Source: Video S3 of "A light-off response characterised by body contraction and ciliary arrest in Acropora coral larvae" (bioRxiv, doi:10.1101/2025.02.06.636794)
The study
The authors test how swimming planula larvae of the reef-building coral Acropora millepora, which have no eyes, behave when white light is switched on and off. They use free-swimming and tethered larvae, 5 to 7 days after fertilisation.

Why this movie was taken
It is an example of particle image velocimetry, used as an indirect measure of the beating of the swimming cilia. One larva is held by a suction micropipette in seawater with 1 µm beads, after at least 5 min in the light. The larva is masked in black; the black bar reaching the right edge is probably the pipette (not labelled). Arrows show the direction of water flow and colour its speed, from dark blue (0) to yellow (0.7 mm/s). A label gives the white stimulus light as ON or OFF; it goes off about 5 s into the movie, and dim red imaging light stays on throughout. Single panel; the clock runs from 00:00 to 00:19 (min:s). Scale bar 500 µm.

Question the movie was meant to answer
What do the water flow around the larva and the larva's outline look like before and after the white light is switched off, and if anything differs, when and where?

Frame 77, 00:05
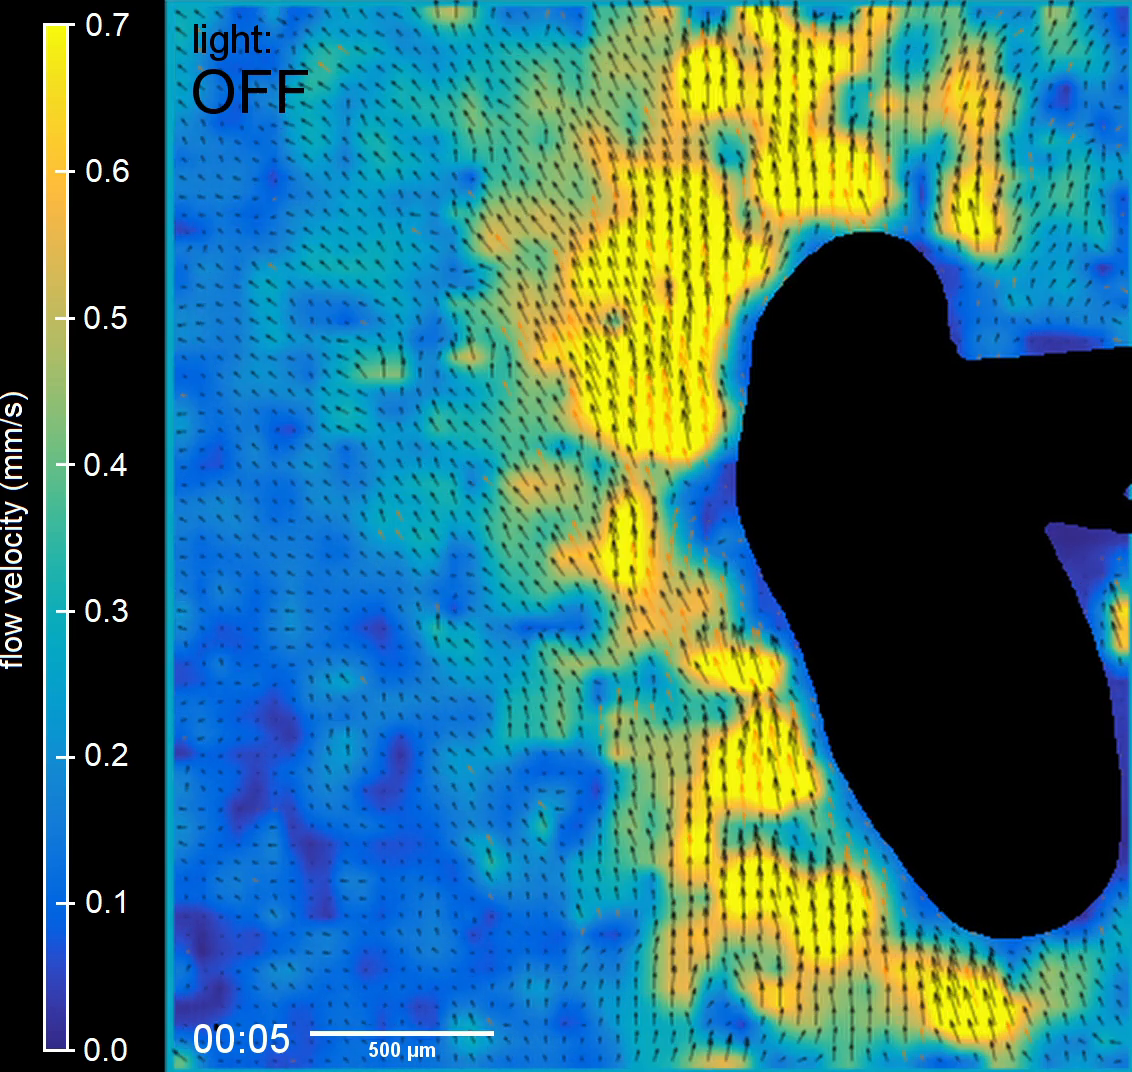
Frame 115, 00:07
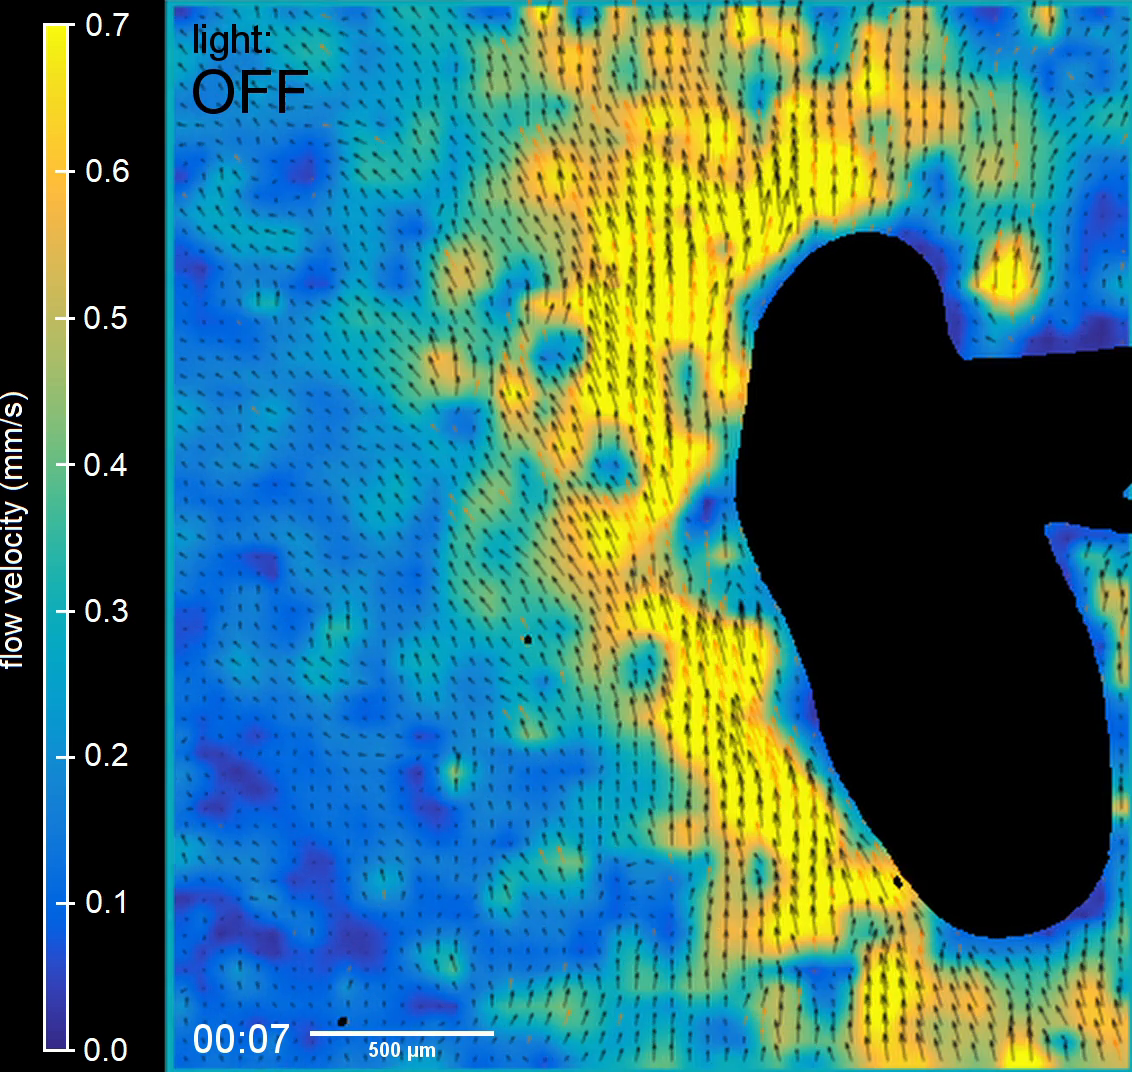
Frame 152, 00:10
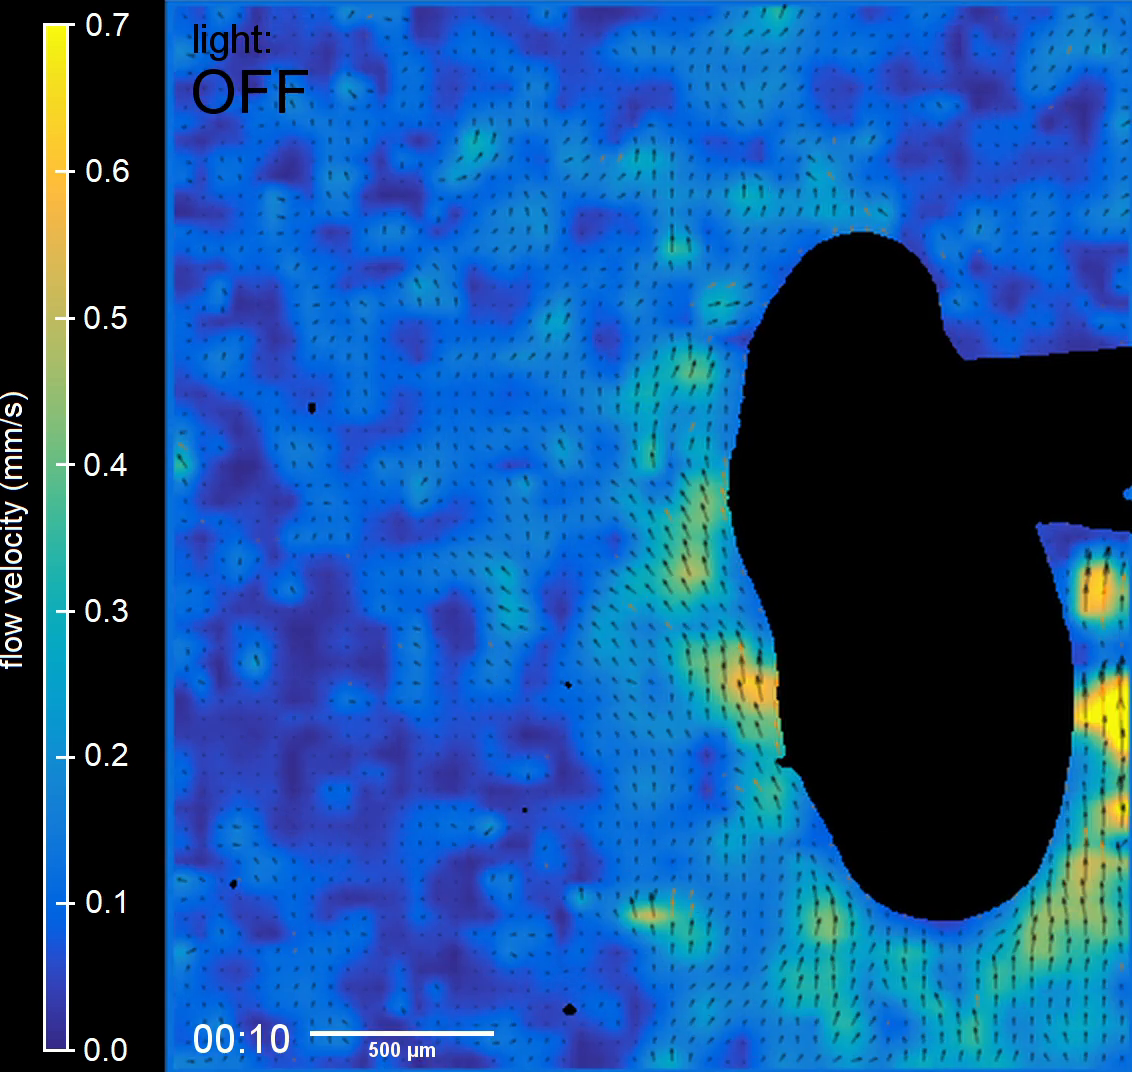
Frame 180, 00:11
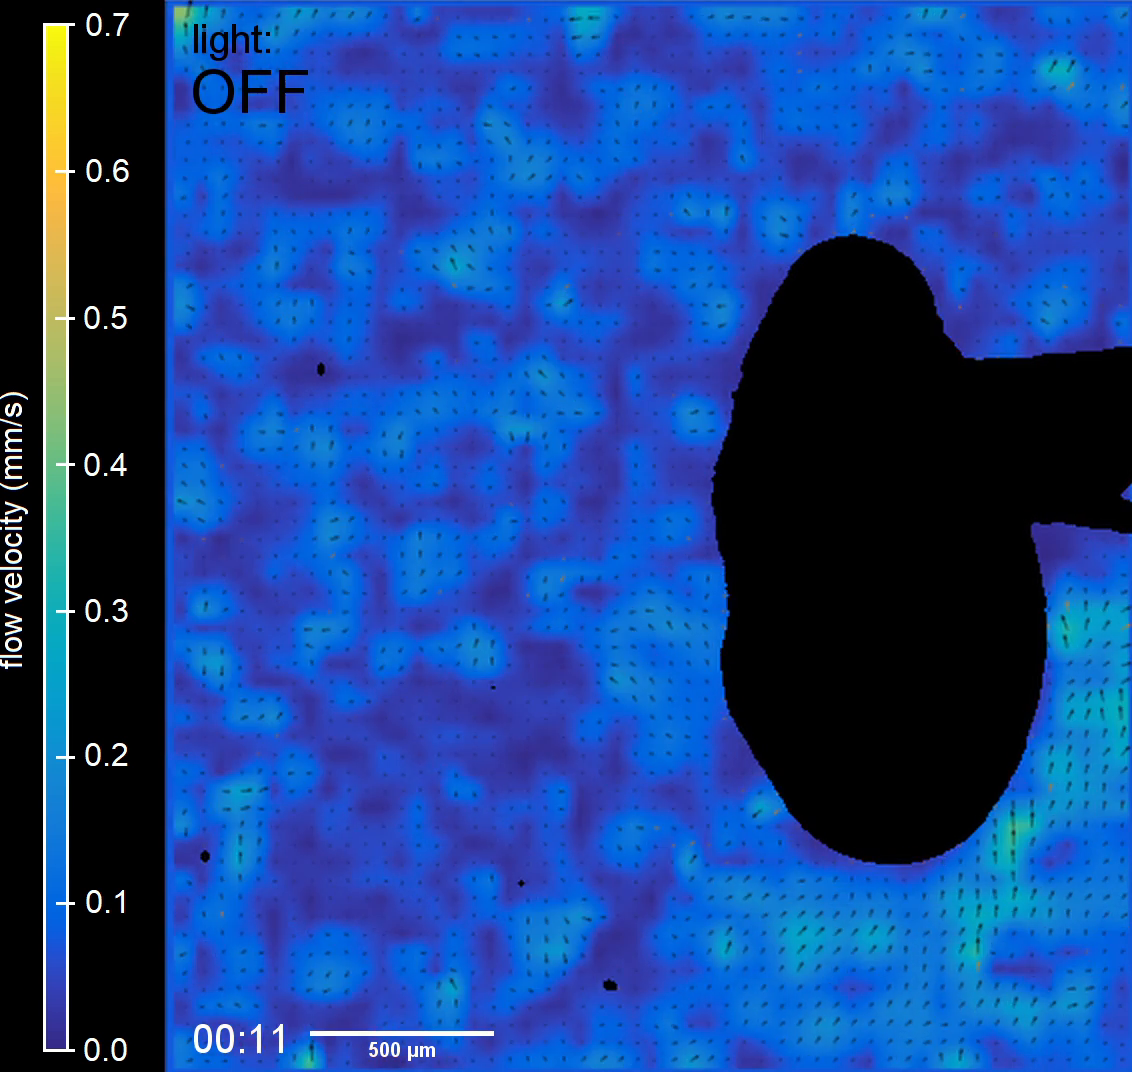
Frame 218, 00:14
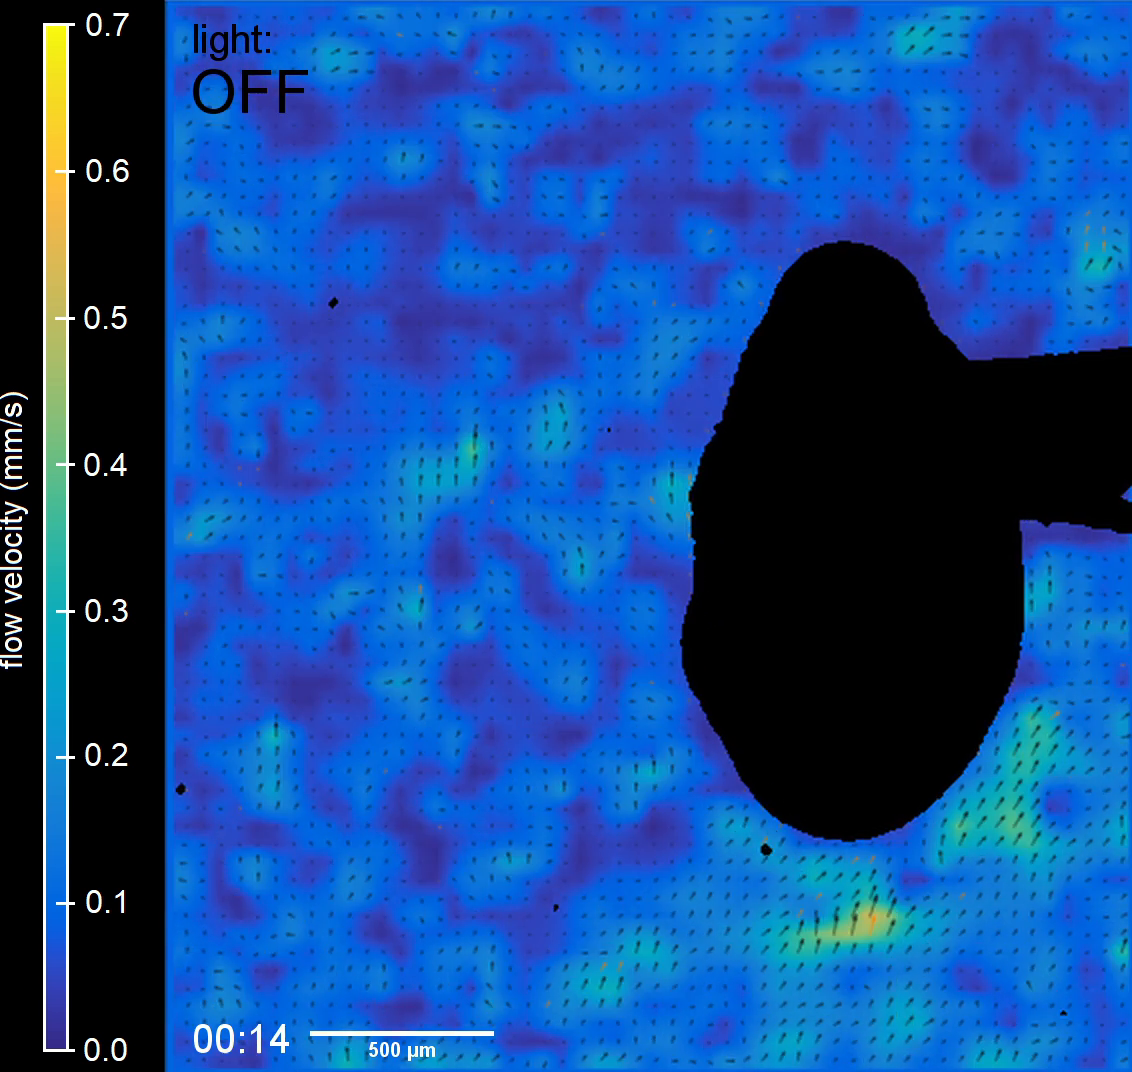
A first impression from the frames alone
A masked particle appears to be carried fast along the free flank while the flow map there already reads slow. Seen: a dark masked particle beside the lower free flank at frame 146 is followed by a small bump on the flank outline higher up at frame 152, and higher again at frame 154. If this is one particle, I estimate from the scale bar and about 15 frames/s that it moves about 0.9 mm/s and then about 0.6 mm/s. The map beside it mostly reads 0.1-0.4 mm/s. Inference: a thin layer at the ciliated surface may still be pumped at near light-phase speed while the wider stream collapses. The first change could then be lost coordination, a lower stroke or patchy arrest, not a simple stop. It would also mean that the flow map underestimates ciliary activity close to the body. My notes read the free flank as nearly stopped and did not use this particle.

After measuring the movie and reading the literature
Fast particle reflects map scaling, not hidden pumping
A speck sliding along a coral larva does outrun the displayed flow map, but all six other measurable specks, including those far from the larva, outrun it by about two to three times as well, so the speck is no evidence of a hidden layer of still-beating cilia.

What could not be tested comes first: there is one larva with a flow map, no raw frames or calibration for it, and no resolved cilia. A second movie with raw beads gave no usable track near the surface.

After white light goes off, water around this tethered larva keeps streaming for seconds and then slows. The first reader saw a dark speck near the lower flank outrunning the map beside it, and suggested that surface cilia were still pumping while the wider stream collapsed.

The speck is real and single, followed in 22 of 22 frames. By scale bar and clock it moves at about 0.9-1.1 mm/s until frame 151, 0.5 at 153-154 and 0.2 at 159-160, while the nearby map falls from about 0.4 to 0.1. The reader's speeds were about right.

The inference lacks support because its control fails. Far from the larva, particles should match the map. Six of six other tracks faster than 0.2 mm/s do not: the map reads 0.34-0.52 of particle speed. Beyond 408 µm, four of four give 0.41-0.48. The speck itself had a ratio of 0.38 when still 340-390 µm away, and later slowed together with the map. The slower tracks give higher ratios, 0.52-0.67, partly because the map has a noise floor.

One remnant favours the reader. For four intervals after reaching the flank the ratio is 0.28-0.35. But the map is slow beside the mask even in full light, 0.24 against 0.60 mm/s further out, and another particle near the body shows 0.32-0.33 well after arrest; a third shows 0.52. Near-body readings are therefore unreliable in both directions. The reader was right that the map understates speed beside the larva in light, but this is not specific to light-off.

The cause of the global mismatch is inferred. By the movie's bar this larva covers about 1.1 mm², against at most about 0.31 mm² in Fig. 5B for the set containing the PIV larvae. The 2022 larva in S6 measures 0.24-0.25 mm² by its own bar, agreeing with Fig. 5B; the 2021 larva measures 0.04 mm² and does not. A scale about twofold too large in S3 would explain most of the gap. Depth averaging in wide-field PIV is the main rival. Neither is proven.

The paper already reports patchy, partial, variable arrest, so the speck adds nothing to the biology. What remains is a caution about absolute particle speeds taken from this movie's scale bar; relative timing is unaffected by a constant scale error.

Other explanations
1) Thin layer still pumping near light-phase speed (about 7%). For: 1 particle, 4 intervals (147-151, 0.27 s) with ratio 0.28-0.35, so about 25-50% faster than the rescaled map. Against: rim deficit in light; one other particle near the body shows 0.32-0.33 well after arrest (frames 207-217); the focal particle then falls to 0.22 mm/s with the map. Not decisive: another near-body track shows the opposite, 0.52.
2) Wide-field PIV averaging slower out-of-focus beads (about 30% as main cause of the global gap). For: roughly proportional; S2 shows fast and slow bright tracks together. Against: does not explain larval area.
3) Different particles, protrusion or mask error (under 2%): contradicted by 22 of 22 frames.
4) Body movement carrying the bump (under 5% for 148-155): it runs along a nearly still outline; it may contribute in 158-161.

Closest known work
Nearest: PMC13245902 (passages opened), the published version of this study: same larvae and PIV, patchy and partial arrest. What is left beyond it is only a technical point: in S3, tracked particles and map disagree by about 2.1-2.4 fold.
PMC7572417 (passages opened): slowing of free-swimming Acropora tenuis about 10 s after step-down; no flow near cilia.
PMC7200650 (passages opened): PIV and particle tracking at adult coral with active or drug-arrested cilia; different stage and stimulus.
PMC8090537 (abstract in search only): out-of-plane motion makes 2D PIV uncertain.

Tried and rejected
Raw-bead movie S2: the decoded copy has about 6.7 frames per second by its clock, so a 1 mm/s particle jumps about 45 px; 0 usable surface tracks in the collapse. Different-particle and mask-error explanations rejected. Dropping the focal and the frame 109-113 particle from the control does not remove the mismatch (slope 0.44). A uniform near-body deficit among tracked particles is not established: ratios 0.32-0.52. A request for folder other5 failed.

